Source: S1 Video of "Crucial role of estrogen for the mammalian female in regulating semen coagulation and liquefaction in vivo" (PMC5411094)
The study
The authors mate wild-type male mice with females that either have or lack estrogen receptor alpha (ESR1) in the epithelial cells of the reproductive tract, and examine the semen and sperm recovered from the uterus.

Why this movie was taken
It is the control recording, to be compared with a matching video from females lacking epithelial ESR1. Semen was squeezed from the uterus of an Esr1 f/f (control) female about 8 h after mating; 5 µL of it, fresh, was put on a glass slide under a coverslip and filmed within 5 min of euthanasia. Single-panel bright-field view, grey scale, no fluorescent marker or stain; 100x objective (1000x magnification). Given speed 12 frames per second (the paper does not say whether this is recording or playback speed); 134 frames. No clock or scale bar is printed. The authors scored sperm in such fields as immotile, non-progressive, slow progressive or rapid progressive. Representative of 3 females.

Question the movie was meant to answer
Do sperm in semen recovered from a control uterus move, and if so, how?

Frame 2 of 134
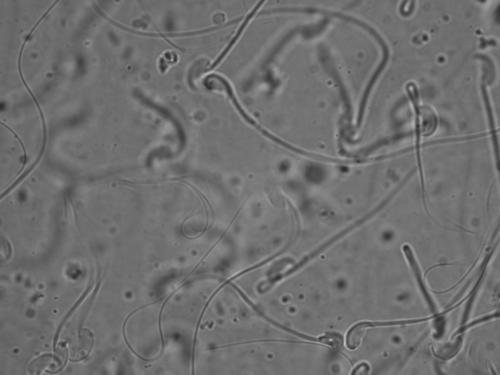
These are mouse sperm about 8 h after mating, suspended in semen that has mixed with the secretions of a control uterus whose epithelium still has ESR1. Each cell carries its condensed nucleus in a hooked head, visible at several flagellar ends. Behind it runs a thick midpiece, where mitochondria wrap the axoneme, then a long principal piece that thins toward the tip, as the tapering tails show.

From other work, dynein motors slide the axoneme's microtubules using ATP from mitochondria and glycolysis. Bicarbonate raises cAMP through soluble adenylyl cyclase, and calcium enters through CatSper, so beating depends on the surrounding fluid. Uterine epithelium helps set that fluid's ions, proteins and proteases under estrogen control. The experiment therefore asks whether sperm held in a normal uterus can still beat and progress, as the reference for females lacking epithelial ESR1.

In this frame the sperm are crowded but largely intact, with heads and tails attached where both can be traced. Flagella range from gently curved to tightly looped, and one is folded into a hairpin. These shapes could be phases of a beat or fixed bends. Blurred segments probably lie at other depths, though fast beating could also blur them. Small particles and granular clumps, of uncertain origin, lie between the cells. One frame cannot establish motility.

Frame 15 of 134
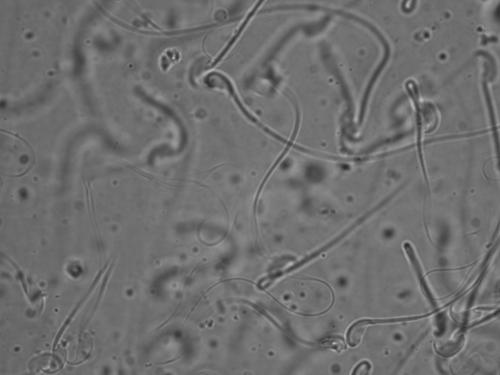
Several sperm are clearly beating, so at least part of this population still has dynein-driven axonemes supplied with ATP after about 8 h in the control uterus. One sperm near the middle progresses while bends alternate along its flagellum: its head leads by about three head lengths in 13 frames, most of it in the first eight (roughly 35 µm/s if 12 frames per second is the recording rate and a head is 8 µm long). Another sperm swims in at the left edge by about two head lengths. Drift is unlikely to carry them, because nearby granules and immotile cells hardly move.

Other beating sperm do not progress. The cell in the lower centre swings its flagellum from straight to arched with its head almost fixed, and the paired sperm at the lower left sweep their tails about stationary heads. Their heads are probably stuck to glass or to each other, so zero progress need not mean weak beating.

The looped and rod-straight cells keep their shape, so their bends are fixed, perhaps in dead, ATP-depleted or stuck cells. The hairpin-folded cell also keeps its fold, but the far end of its flagellum swings slightly and regularly, so a fixed bend need not mean a dead motor. At least one blurred flagellum at another depth also undulates.

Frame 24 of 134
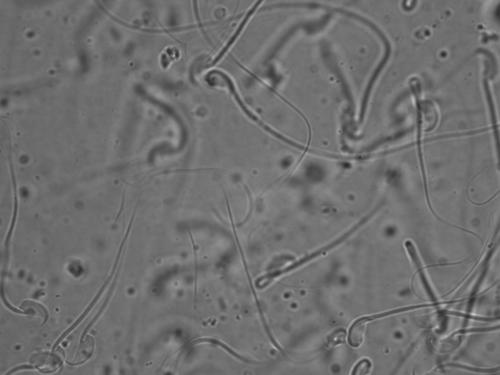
Several sperm are now swimming, so forward motility is not limited to one cell after about 8 h in the control uterus. The first swimmer drives on past the looped cell and its head leaves the field. An out-of-focus sperm moves its front end two to three head lengths over 9 frames, toward the free tail of the hairpin-folded cell, while bends change along its trailing flagellum. A third enters below the lower-centre cell and crosses about two head lengths in 7 frames on a curved path.

Non-progressive beating also continues. The paired sperm at the lower left repeatedly sweep their tails to one side and back. The left-edge sperm has stopped travelling, and swings its long flagellum upright while its head barely shifts. The tethered lower-centre cell throws its arch over into a deep U on the opposite side. Their axonemes are generating force that the held heads cannot turn into travel.

A sperm right of centre keeps a sharp proximal bend while its thin distal tail swings repeatedly. Its principal piece is probably still active; in other work on mouse sperm, glycolysis there supplies ATP locally (PMC9445201). Passing flow could contribute, but many neighbouring cells remain still.

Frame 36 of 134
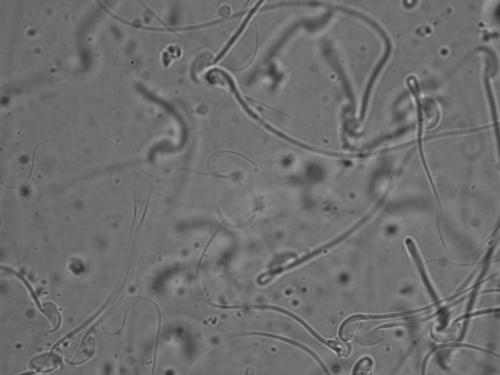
The swimming sperm keep generating bends, but crowding and attachment determine which beats become travel. Another sperm is progressing at the lower right: its hooked head advances one to one and a half head lengths toward a bent-necked neighbour, then loses its sharp hooked profile, perhaps because the cell rolls as it swims, as mouse sperm do in other work (PMC6023239).

The tethered lower-centre cell shows the wave clearly. The U-shaped bend made near its held head moves toward the tip while the midpiece curves the opposite way, as expected if dynein activity alternates between sides of the axoneme. At the left edge, the proximal flagellum swings across and turns its head, so that attachment is loose or pivoting. The lower-left pair complete another sweep and return.

The out-of-focus swimmer I called progressive keeps beating but gains little further ground beside the hairpin-folded cell's tail. It may be obstructed, so its progression was only brief. The rod-straight and V-shaped cells remain still.

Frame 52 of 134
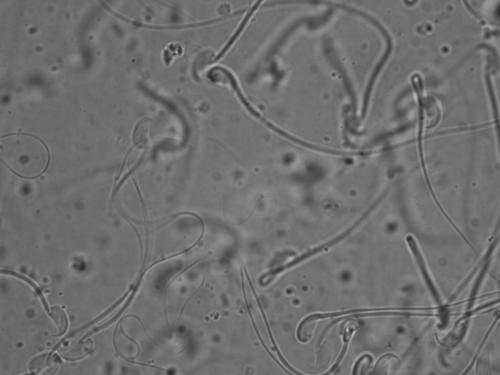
The fastest swimmer so far now crosses the field. A sperm enters below the lower-left pair and covers nearly three head lengths in 4 frames, roughly 60 to 70 µm/s under the earlier assumptions, so some axonemes still deliver strong thrust. It then slows beside an out-of-focus bent cell left of centre, where its flagellum forms a deep S: one crest stays in place while a reverse bend forms behind the head. Such deep bends resemble hyperactivation, but this remains a guess.

Flagellar force also moves cells I had treated as held or bent out of action. At the lower right, the bent-necked sperm travels steadily, bend first, by a little over one head length in 16 frames, while the rod-straight cell lying across it stays put, so bulk flow is unlikely. The sperm that was approaching it has caught up and travels alongside, so its own distal tail, or an adhering partner, could supply the thrust.

The lower-centre sperm throws its flagellum into a deep U, and its head turns and shifts by about half its length, so its tether pivots or is loosening. The flagellum beside it bends in parallel, probably through fluid coupling or contact. The lower-left pair's tails also sweep in parallel, and the out-of-focus sperm still beats without advancing.

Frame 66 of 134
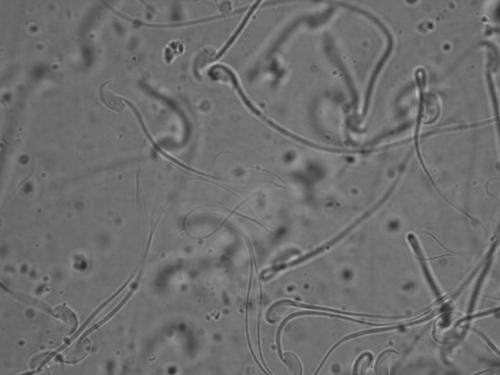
A held sperm breaks free and becomes a rapid swimmer. After its deep U straightens, the lower-centre sperm's head leaves its site at about frame 58 and covers roughly three head lengths in 9 frames (about 35 µm/s under the earlier assumptions), reaching the rod-straight cell. Its attachment was therefore temporary and had hidden a vigorous motor. Strong bending may have loosened it, though the frames show only that release followed the bend.

The swimmer left of centre has slowed. Its head hardly advances while the flagellum is bent sharply beneath it. The midpiece then swings to one side and back, and the hooked head moves away by about one and a half head lengths over 14 frames, only about 10 µm/s, so the same cell can change from rapid to slow. Alternating dynein activity still produces net thrust.

The bent-necked sperm gains another head length, bend first. Its companion shows a hooked head and a strongly curved neck, and the two travel as a pair, supporting shared thrust or adhesion. The left-edge and lower-left sperm sweep around heads that only creep, while the hairpin-folded cell stays in place, arguing against bulk flow.

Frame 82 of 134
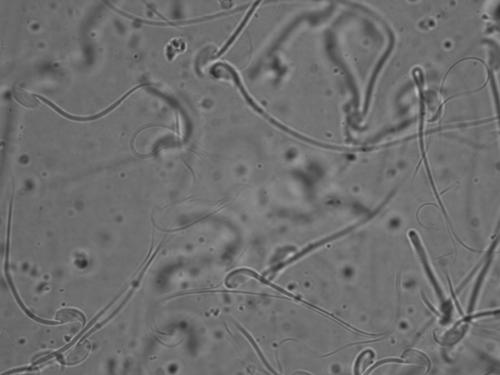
The freely swimming sperm left of centre is now turning bends into travel more efficiently. Its head advances steadily by about three head lengths in 16 frames, roughly 15 to 20 µm/s under the same assumptions and faster than over the last interval. Its midpiece arches one way and then a reverse bend forms behind the head, while the first crest stays almost in place as the cell moves ahead. The wave thus runs toward the tip, and fluid drag on it pushes the cell forward.

The travelling pair has separated. The bent-necked sperm gains nearly two head lengths in all, and moves about twice as fast once its companion swings away at about frame 77, sliding past the hairpin-folded cell. It probably supplies its own thrust, and the companion may have been holding it back, which weakens my idea that it needed a partner. The freed lower-centre sperm drives on among the stiff cells.

The left-edge sperm swings its flagellum from trailing to upright around a held head. A blurred flagellum sweeps beside motionless cells, showing again that active and inactive sperm coexist.

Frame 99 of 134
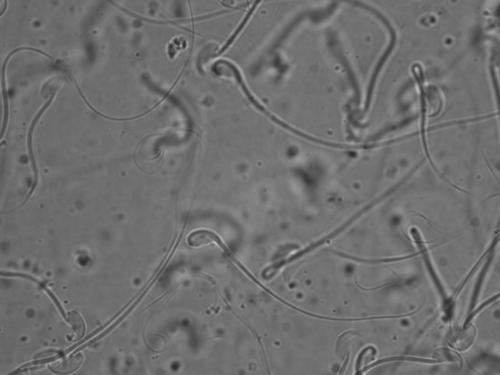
Faster swimming appears again beside the slower travel. A sperm emerges head first from beside the rod-straight cell and gains about two head lengths in 8 frames, its midpiece nearly straight at first, before passing beneath the hairpin-folded cell. Another enters beside the left swimmer and advances about one head length in 3 to 4 frames. Both suggest about 25 to 30 µm/s under the earlier assumptions, so several axonemes still produce strong, efficient thrust.

The left swimmer's head leaves the field, while its flagellum arches back toward the left-edge sperm. Its bend slips only slowly backward as the tail slides through it. The path is therefore curved, perhaps from an asymmetric beat, which calcium can promote in other work.

The bent-necked sperm gains nearly another two head lengths alone as a deep distal bend forms and straightens, supporting the idea that its own tail drives it. The lower-left pair's tails still sweep close together, probably through contact or fluid coupling, while one of their heads slips by more than half its length. The left-edge sperm completes its return stroke around a pivoting head.

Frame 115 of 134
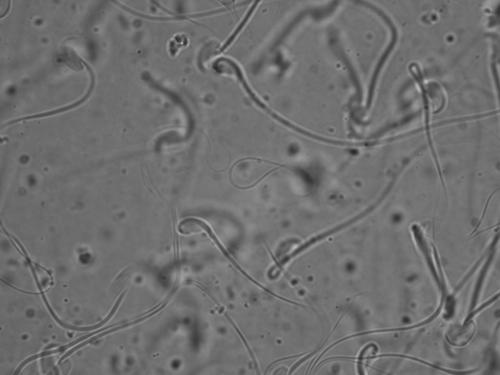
A second held sperm breaks free. The left-edge sperm had crept and pivoted about its head; from about frame 110 its head swings round past the pair's tails, its flagellum draws out into a deep U behind it, and by frame 115 the head has travelled about two head lengths, roughly 35 µm/s under the earlier assumptions. Its earlier lack of progress therefore reflected attachment, not a weak motor.

Obstacles also steer sperm. At the lower right a sperm that had been creeping into the field accelerates, covering nearly three head lengths in 6 frames, roughly 45 µm/s. On reaching the motionless, rod-straight cell it turns and runs alongside it, its midpiece curving behind. The stiff cell hardly moves, so this is probably steric guidance: the flagellum pushes the head along whatever it meets, as bull sperm follow channel walls (PMC4876399). The sperm that had passed beneath the hairpin-folded cell turns sharply and swims off.

The bent-necked sperm gains less than a head length. The left swimmer's tail has drawn out of the field. The hairpin-folded cell keeps its fold while its distal flagellum keeps its small swing, so it is bent but not inactive.

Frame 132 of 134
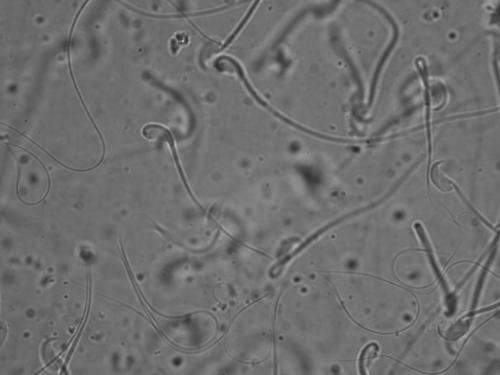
Contact and crowding now decide whether beating becomes travel. The rapid swimmer covers just over one head length past the rod-straight cell in 3 frames, then its head stalls beside the thin, swinging tail of the sharply bent sperm right of centre. Its midpiece swings aside and the distal flagellum throws a deep loop, so the motor keeps working while the head is blocked or stuck. The bent sperm is not displaced, so obstacles may stop sperm as well as steering them.

The bent-necked sperm, now central, gains a little over two head lengths in 8 frames, then about one in the next 9 as it nears a still, out-of-focus cell. Contact is possible but unproven, since their depths differ. The sperm freed from the left edge travels on for about two and a half head lengths in 9 frames, crossing toward the centre, then slows. An upper-left sperm that had paused swims out of the field, its tail following in a long curve. The lower-left pair's heads have slipped out of view, but their tails still flick upright together.

After about 8 h in a control uterus, then, immotile, non-progressive, slow and rapid sperm coexist, so this fluid still permits progressive motility in some cells.

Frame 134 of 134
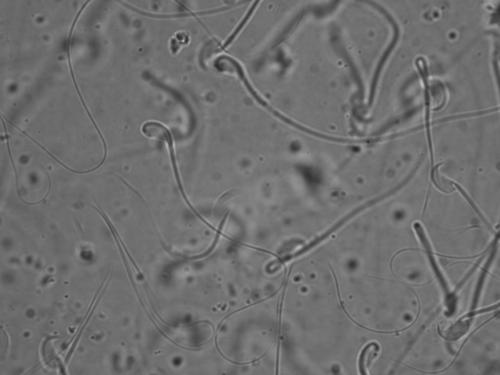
Several sperm finish the recording still beating but gaining little ground, so stalled cells remain mechanically active. The bent-necked sperm hardly advances, although its flagellum bows outward behind the head. The rapid swimmer's head stays beside the sharply bent cell's tail while its distal loop opens, so the next phase of the beat continues against the obstruction.

The sperm freed from the left edge, now between these two, advances by less than a head length as its midpiece sharpens and its trailing flagellum swings, probably because it is also rolling or rising into focus. The lower-left pair's tails sweep over from upright together, around heads outside the field.

The sharply bent cell's thin distal tail swings across beside the stalled head, so its principal piece probably still beats, as it has since early in the recording. Motility class should therefore not be read from bent shape alone. These two frame intervals are too short to reclassify any cell's progression.

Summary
Mouse sperm swim when dynein, using ATP, slides axonemal microtubules and makes bends that run toward the tail tip; fluid drag on those bends pushes the head forward. In this control uterine fluid, about 8 h after mating, cells in all motility states coexist. Times assume 12 frames/s recording, so the clip lasts about 11 s. Rapid swimming is present from the start: one sperm moves at roughly 35 µm/s in the first second while others beat around held heads and many keep fixed shapes. From 3.2 to 3.9 s (frames 38–47) another sperm crosses at about 60–70 µm/s, slows left of centre, then swims away slowly (frames 52–82). From 3 to 11 s (frames 36–132) a bent-necked sperm crosses much of the field, at first beside a partner and then faster alone. Two held sperm break free and swim off at about 35 µm/s: the lower-centre cell at 4.8 s (frame 58) and the left-edge cell at 9.2 s (frame 110). One late swimmer is deflected along a stiff cell and then stalls, still beating. Attachment, obstacles and cell shape, as well as motor activity, therefore decide which beats become travel. Stationary cells and granules share only a slow, common drift.

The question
Yes, some sperm recovered from this control uterus move, and the movie shows this clearly. Rapid progression is seen in frames 2–10, 38–47, 58–66, 103–109 and 110–118 (roughly 35–70 µm/s if 12 frames/s is the recording rate and heads are 8 µm long), and slow progression in frames 36–82. Non-progressive beating is clearest in the lower-left pair, and the rod-straight and V-shaped cells stay immotile throughout. The question of how they move is answered only partly. The class boundaries depend on unverified speed and scale, one cell can be rapid and then slow, attachment can make a vigorous cell look non-progressive, and one small field gives no reliable proportions. The movie also cannot show that epithelial ESR1 is responsible; that needs the matching knockout recording.

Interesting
1. Some bent sperm keep working tails. The bent-necked cell swims bend first (frames 36–132), and both the hairpin-folded and the sharply bent cell swing their distal tails through most of the clip while rod-straight neighbours stay still. The bends could reflect swelling, which angulates or coils sperm flagella in other work (PMC6066314). I am confident of the motion but unsure of the cause. Test: film fresh sperm across osmolalities with a viability dye.

2. Adjacent tails move together. The lower-left pair's tails sweep nearly in parallel for most of the clip. Fluid forces alone can synchronise flagella in Volvox (PMC4113993), but these tails lie close enough to touch. Moderately sure; chance is possible in one pair. Test: high-speed phase tracking of pairs at varied spacing and viscosity.

3. Held sperm can escape and then swim rapidly. The lower-centre sperm leaves just after a deep U-bend straightens (frames 52–66), and the left-edge sperm as its head swings round (frames 110–118). Strong bending may break weak adhesion: inducing hyperactivation was enough to release pig sperm from oviduct glycans (PMC9019019). I am confident of both releases, less so of the cause. Test: compare release rates on non-stick glass, and with CatSper-null sperm.

